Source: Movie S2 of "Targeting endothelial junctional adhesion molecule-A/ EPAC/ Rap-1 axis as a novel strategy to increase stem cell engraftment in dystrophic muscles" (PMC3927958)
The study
The authors ask how the endothelium, and in particular the junctional adhesion protein JAM-A, influences the passage of mesoangioblasts (vessel-associated stem cells tested as a therapy for muscular dystrophy) out of blood vessels. They use mice, and cultured mouse and human endothelial cells.

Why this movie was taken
It looks at the endothelial junctions themselves, in cultured endothelial cells isolated from the lungs of wild-type mice (left panel, labelled JAM-A-WT) and of mice lacking the JAM-A gene (right panel, labelled JAM-A-null), and then immortalised. Both stably express PECAM-1 tagged with AcGFP, shown in white, as a marker of cell-cell junctions. Live spinning disk confocal imaging; the methods describe stacks of planes 2 µm apart over 12 µm, shown as maximum projections, every 12 min for 300 min. The number printed at top left is the time in minutes. No scale bar is visible in the frames supplied.

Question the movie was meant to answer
How do the cell-cell junctions look and behave over 5 h in endothelial cells with and without JAM-A?

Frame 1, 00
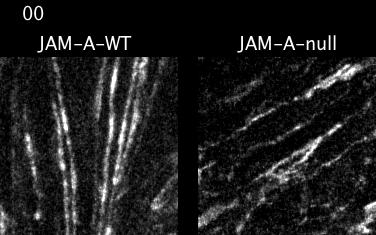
Cultured lung endothelial cells seal to one another along their borders, and PECAM-1-AcGFP marks those contacts because PECAM-1 molecules on neighbouring cells bind each other. In endothelium generally, PECAM-1 shares the border with VE-cadherin adherens junctions, anchored to actin, and with tight junctions, where JAM-A also binds its counterpart across the contact and, inside the cell, recruits scaffold and polarity proteins and signals to small GTPases such as Rap1. Junctions are constantly remodelled as membrane slides and adhesion molecules turn over, so the comparison asks whether losing JAM-A changes how borders are organised and how steady they are.

At the start, both cultures have PECAM-1-positive contacts, so JAM-A is not required to bring PECAM-1 to the border. The wild-type cells look long and narrow, with extended, fairly straight borders often running in near-parallel pairs, probably the two sides of a slender cell. The null cells are also elongated, but their borders vary more: thin, faint stretches alternate with broad, split or mesh-like patches, probably where neighbouring membranes overlap or ruffle. Weak stretches could mean sparse PECAM-1 rather than a gap. The different alignment of the two fields need not reflect genotype, and one frame cannot show stability.

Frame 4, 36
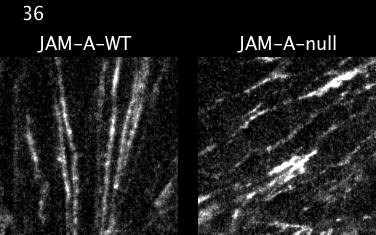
The JAM-A-null cells are reshaping their contacts within tens of minutes, while the wild-type cells mostly hold theirs in place. In the null culture, a forked border first closes into a narrow loop, tightens into a compact, PECAM-1-dense hook by about 24 min, then flattens into thick parallel streaks by 36. A second patch on a neighbouring border condenses and elongates, and thinner stretches fade, reappear or shift. Such speed fits membrane overlaps sliding and folding, with existing PECAM-1 gathered into them, better than new synthesis. Actin-driven protrusion and uneven actomyosin pull are probable drivers, perhaps less restrained without JAM-A's signalling to Rap1, but neither is labelled here.

The wild-type cells are not frozen: one pair of borders partly merges and the end of another shifts sideways, yet the long contacts keep their course. This is a first hint that JAM-A steadies junctions, from one small field per genotype; a locally more motile null cell could look similar.

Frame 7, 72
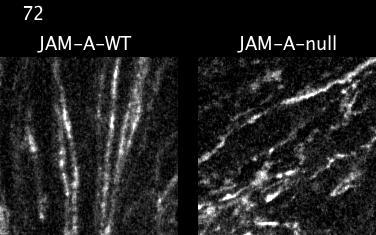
The JAM-A-null cells keep taking contacts apart and rebuilding them, and not all of this is loss. The thick parallel streaks slide along each other, condense by 60 min into a dense wedge that a short branch appears to link to the neighbouring border, then break into separate patches by 72. Meanwhile, the broad border above narrows and joins into a long, nearly continuous line, so cells without JAM-A can still assemble an ordered contact. A neighbouring border becomes more continuous by 60, then kinked and patchy, while a mesh grows beside the long one, probably where membranes overlap.

Membrane sliding under uneven actomyosin pull could explain this; PECAM-1 is also known to recycle through a compartment near endothelial borders, which may help redistribute it. Broken signal does not prove open gaps.

The wild-type cells keep their paired borders on course, with PECAM-1 shifting mainly along them and one short contact becoming patchier. The contrast in persistence therefore holds beyond the first half hour.

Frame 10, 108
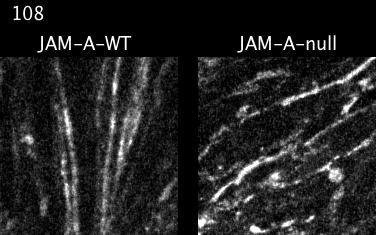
The JAM-A-null cells now assemble a second long contact out of the patches that had broken apart. By 84 min a PECAM-1-positive strand has re-formed along nearly the course that a bright strand held at 60; it thickens into a short dense bar beside scattered streaks at 96, and by 108 the bar and streaks lie in one long, curved, nearly continuous border. Patches probably slide together and join as the membranes realign along an older contact site. Losing JAM-A therefore does not block junction assembly; what these cells seem to lack is persistence.

The mesh beside the upper border tightens into a narrow loop, then a compact streak. That border's dense part stays put while its thin extension breaks up, so null contacts are not uniformly unstable. A rounded PECAM-1-rich body is distinct at 84, not at 96, and distinct again at 108; it could be a curled ruffle, a bleb or internalised membrane.

The wild-type cells keep their long paired borders on course, although one pair blurs locally and a short contact shrinks to a spot.

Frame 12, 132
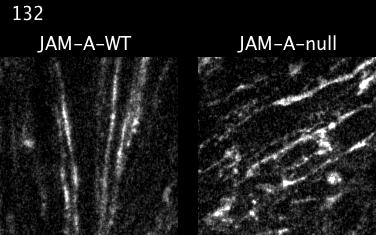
The JAM-A-null cells carry the long contact they had just built along its own axis and reshape it as it goes, so that border held its smooth form for little more than one 12-min interval. By 120 min its rear end has begun to draw up, while the front end has pushed on and bent into a thick, PECAM-1-dense hook toward the neighbouring border. By 132 both ends lie roughly a fifth of the field farther along than at 108; the hook has opened into a branched, ladder-like patch, and the strand behind it is thinner and grainier. Both ends moving the same way suggests that a cell is gliding along its neighbour and dragging the contact with it, though PECAM-1 gained at one end and lost at the other would look similar. Rebuilding continues next door, where a short streak becomes a dense wedge with a thin line running toward the adjoining border.

The dense upper contact again stays put, so the whole field has not drifted. One rounded PECAM-1-rich body also persists for 24 min, making a brief ruffle less likely there.

The wild-type cells keep their long pairs; PECAM-1 in one broad, blurred stretch becomes beaded, a local rearrangement without a change of course.

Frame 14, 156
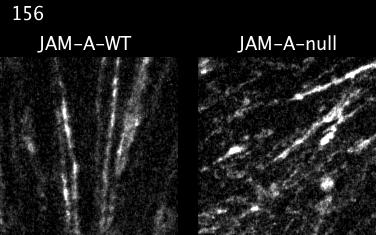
The JAM-A-null cells keep moving this contact along its axis while they gather and spread its leading end. By 144 min the ladder-like patch has condensed into a dense PECAM-1 hook, almost cut off from the strand beyond it. By 156 the hook has opened into a fork that reaches toward that strand, leaving a compact clump beside it, and both ends of the contact lie farther along than at 132. A leading cell edge that repeatedly folds and re-extends as the cell advances would explain both the travel and the changing shape; pulses of actomyosin contraction are a possible cause, but 12-min sampling cannot establish a rhythm. The adjoining wedge-and-line border first forms a longer thin line, then fades to scattered traces, so PECAM-1 there has dispersed or the membranes have separated.

The upper null contact now remodels too: its inner end draws back as it becomes straighter and narrower, perhaps under tension. The rounded body dims at 144 and a bright one lies nearby at 156, either the same structure returning or a second one.

In the wild-type cells, the beaded stretch broadens and blurs again, while the long pairs keep their course.

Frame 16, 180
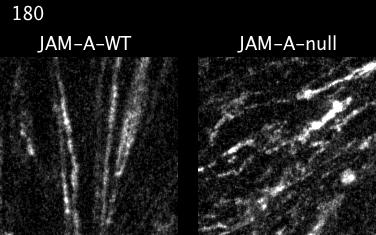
The JAM-A-null cells compact the forked contact into a single thick bar instead of restoring the long border. By 168 min PECAM-1 has gathered into a dense knob at the fork's end while the strand behind it turns beaded. By 180 the strand's near half is thick and its far half has frayed into faint streaks. The contact's front end has almost stopped advancing while its rear keeps drawing up, so it shortens as it thickens. This fits membrane overlap bunching along the contact as a cell's trailing part catches up, with actomyosin pull a likely but unlabelled force, although a larger local pool of PECAM-1 cannot be excluded. The clump beside it becomes a short, separate bar, then disperses. The upper contact's inner end swells into a knob, while farther along the monolayer a curved border emerges and a dense patch already present at 156 stretches into a line, so assembly continues alongside dismantling.

A rounded PECAM-1-rich body is visible throughout, shifting position, so a mobile, lasting structure is plausible there.

The wild-type cells keep their long pairs. Their blurred stretch resolves into two edges meeting at a tapered tip, supporting my reading of a slender cell end or overlap, and the short contact lengthens again from a spot.

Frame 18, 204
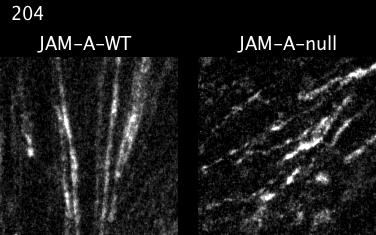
The JAM-A-null cells reverse the contact's travel as they pack the thick bar into a shorter, denser mass and then spread it out again. By 192 min its front end has drawn back and PECAM-1 is concentrated in a compact body with a frayed fringe. By 204 this has opened into a dense edge beside a fainter mesh, reaching back over membrane the contact had left, with thin beaded strands trailing behind. A cell retracting its advanced end and re-spreading the other way would explain the change, with overlapped membranes sliding apart as it does so; contraction and its release could drive this, though actin is unlabelled. The short neighbouring contact smooths into a curved strand ending near the dense edge, while a lower border breaks into two dense patches joined to a thin line. The upper contact's terminal knob thins, then broadens again, so its end keeps remodelling while its course holds. The rounded PECAM-1-rich body shrinks and shifts.

The wild-type cells keep their long pairs. The slender tip blurs at 192, then resolves into two edges ending at about the same place, so PECAM-1 or membrane overlap there can rearrange without moving the contact.

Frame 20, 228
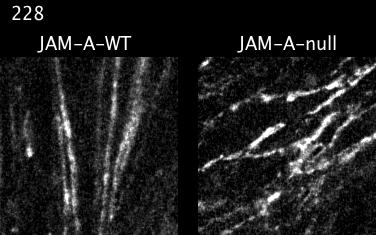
The JAM-A-null cells now join separate contacts into a branching network, the most extensive assembly in several intervals. By 216 min the upper contact's inner end has linked to a thin curved strand, and by 228 this forms a long, beaded border with dense nodes, while a parallel branch extends beneath it. Next to it, a thin strand thickens into a bar that forks from the neighbouring border. The dense edge I followed before sends a short bridge to the curved strand by 216, then spreads into a mesh with open pores reaching the lower border. Overlapping membranes probably spread and re-engage here, allowing PECAM-1 to bind across new contacts, although a better-focused layer could reveal some existing strands. The pores need not be gaps between cells. The rounded body can no longer be told apart from the mesh.

The wild-type cells keep their long pairs; the tapered tip blurs into the strand beyond it, so its two edges now run on more continuously.

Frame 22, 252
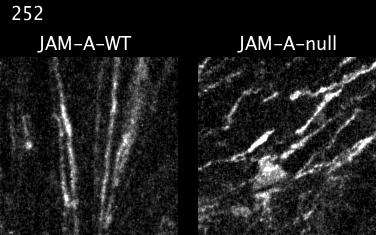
The JAM-A-null cells pull apart the network they had just joined, so the links lasted no more than about two 12-min intervals. By 240 min the upper border's inner half buckles and separates from its dense knob; by 252 it is an angled segment and a stray streak. The bar feeding the mesh and the mesh itself shift together back along the cells' long axis, by roughly a fifth of the field in 24 min, continuing the backward movement, and the bar trails a long thin strand behind it. The branch beneath the upper border lengthens inward, so contacts extend even as links break. The mesh fills in and becomes a broad, sharp-edged PECAM-1 patch above a dark slit. In other endothelial cells, lamellipodia that overlap a neighbour hold plaques of VE-cadherin (PMC7815704); PECAM-1 spread over such an overlap could look like this, so one cell is probably moving across another here. A folded membrane is possible, and the slit need not be a gap.

The wild-type cells keep their long pairs, although PECAM-1 thins along the upper part of the blurred border and concentrates near its tapered tip, and a short bridge appears between the lower ends of another pair.

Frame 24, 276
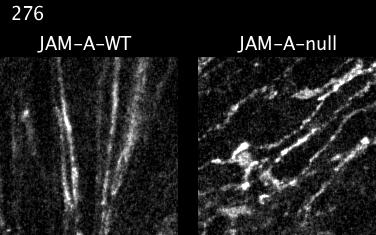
The JAM-A-null cells break up the broad overlap within 24 min, turning it into narrower contacts. By 264 min PECAM-1 has cleared from parts of the patch, leaving a ring and arch with a dense clump beside it. By 276 this has split into a knobbed cluster under a curled hook and a curved strand leading to a neighbouring border. In other endothelial cells, junction-associated lamellipodia overlap a neighbour briefly and leave clustered VE-cadherin as they retract (PMC7815704). The sequence fits that process if PECAM-1 behaves alike, though folding membrane remains possible and the dark openings need not be gaps.

The branch beneath the upper border thins as it extends inward into a long beaded line, perhaps spreading existing PECAM-1 over more contact. The upper border's inner segment nearly rejoins the dense knob at 264, then parts again by 276 as the knob broadens: a brief reconnection, again without persistence.

The wild-type cells keep their long pairs, but they too move. The tapered tip sharpens into two edges again about a tenth of the field farther along than at 204, so the slender cell end has probably crept forward between its neighbours without leaving its course. The short bridge is no longer distinct, and the small contact's bright spot fades before one appears at its other end.

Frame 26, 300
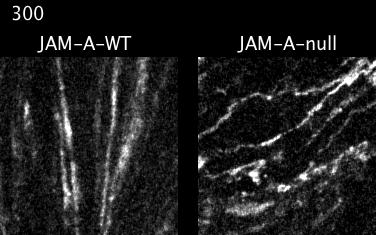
The JAM-A-null cells finish by smoothing two long contacts while dismantling others nearby. The upper border's inner segment and its dense knob are bridged by faint pieces at 288 min, and by 300 the knob has thinned into a nearly continuous line, so its PECAM-1 probably spread along the re-formed contact. The branch beneath extends farther inward and becomes smoother, now running where a dense bar lay earlier. Below it, the knobbed cluster resolves into separate nodes; a compact round body beside it, probably condensed from the same hook and border, reaches the edge of the field by 300. A thin strand then runs beside an isolated clump, and the neighbouring bar has shortened and largely dispersed.

The wild-type cells keep their long pairs to the end, while PECAM-1 in the blurred border gathers into a broad segment above its tip.

Over 5 h, about 89% of wild-type border lines lie in the same place one frame later, against 66% in the null cells; after 300 min the figures are 65% and 28%, where chance is about 20%. Null cells repeatedly build contacts but rarely hold their form or place, whereas wild-type borders mostly remodel in place. This supports JAM-A stabilising junction organisation, but one field per genotype cannot prove it, and permeability was not measured here.

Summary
Endothelial cells hold their monolayer together through contacts that must be stable yet renewable. PECAM-1 binds PECAM-1 across these borders; JAM-A also binds across them and, in other work, signals to scaffold proteins and Rap1. In the wild-type culture, the long, often paired borders keep their course from 0 to 300 min while PECAM-1 shifts within them: one pair blurs at 108, shows a sharp tapered tip at 180 that has crept forward by 276, and is a broad segment at 300. The JAM-A-null cells also bring PECAM-1 to contacts, but repeatedly rebuild and move them. A forked border at 0 folds and breaks up by 72; a long border forms nearby by 108, travels along its own axis through 156, has compacted into a thick bar by 180 and draws back by 192. A branched network at 228 gives way to a broad overlap at 252 that splits by 276, while two long borders smooth by 300. Cells gliding past one another, with membrane sliding and uneven actomyosin pull, probably drive this, but actin and cell bodies were not labelled.

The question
The movie answers the question partly. It is clear about appearance and behaviour in these two fields: wild-type junctions are long, fairly straight and mostly remodel in place (compare 0, 108, 180 and 300), whereas JAM-A-null junctions vary in thickness and continuity and change form and place within 12–24 min (0–36, 108–132, 228–276). About 89% of wild-type border lines lie in the same place 12 min later and 65% after 300 min, against 66% and 28% in the null cells (chance about 20%). Null cells can still make long, continuous borders (108, 300), so the difference lies in persistence more than in the ability to assemble. Part of it is movement: allowing small local shifts makes successive null images match better, though still not as well as wild-type ones. JAM-A loss has been reported to speed cell motility (PMC9302484), so steadier junctions and slower cells are both possible readings. One field per genotype, without JAM-A re-expression, cannot separate these from differences between lines or in local density. Permeability and mesoangioblast passage were not measured.

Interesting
First, null borders keep a shared orientation, within about 5° at the times measured, from 0 to 300 despite constant rebuilding. Cell elongation may therefore be maintained separately from junction stability, perhaps by stress fibres or matrix adhesions. I am sure of the alignment, unsure of the cause. Imaging actin and focal adhesions, with myosin inhibition or patterned substrates, would test it.

Second, null contacts travel along the cells' long axis and then reverse (108–156 one way, 180–204 and 228–252 the other), gathering PECAM-1 into dense masses and spreading it again as they go; a broad patch also resolves into narrower contacts (252–276). This could reflect cells shuttling back and forth, contraction pulses or lamellipodial overlaps. The changes are clear, the mechanism only moderately likely. Faster imaging with a cell-body label, actin and VE-cadherin reporters, plus separate Rac/Arp2/3 and ROCK inhibition, would distinguish migration, protrusion and contraction.

Third, a rounded PECAM-1-rich body lies beside null contacts at 84 and, dimming at 144, from 108 to 204. It could be internalised membrane, a bleb or a curled ruffle; lasting this long argues against a single brief ruffle, if it is one structure. I have low confidence in any identity, or in a genotype difference. Surface antibody labelling of live cells, endosome markers and finer z-sections, across many fields, would tell.

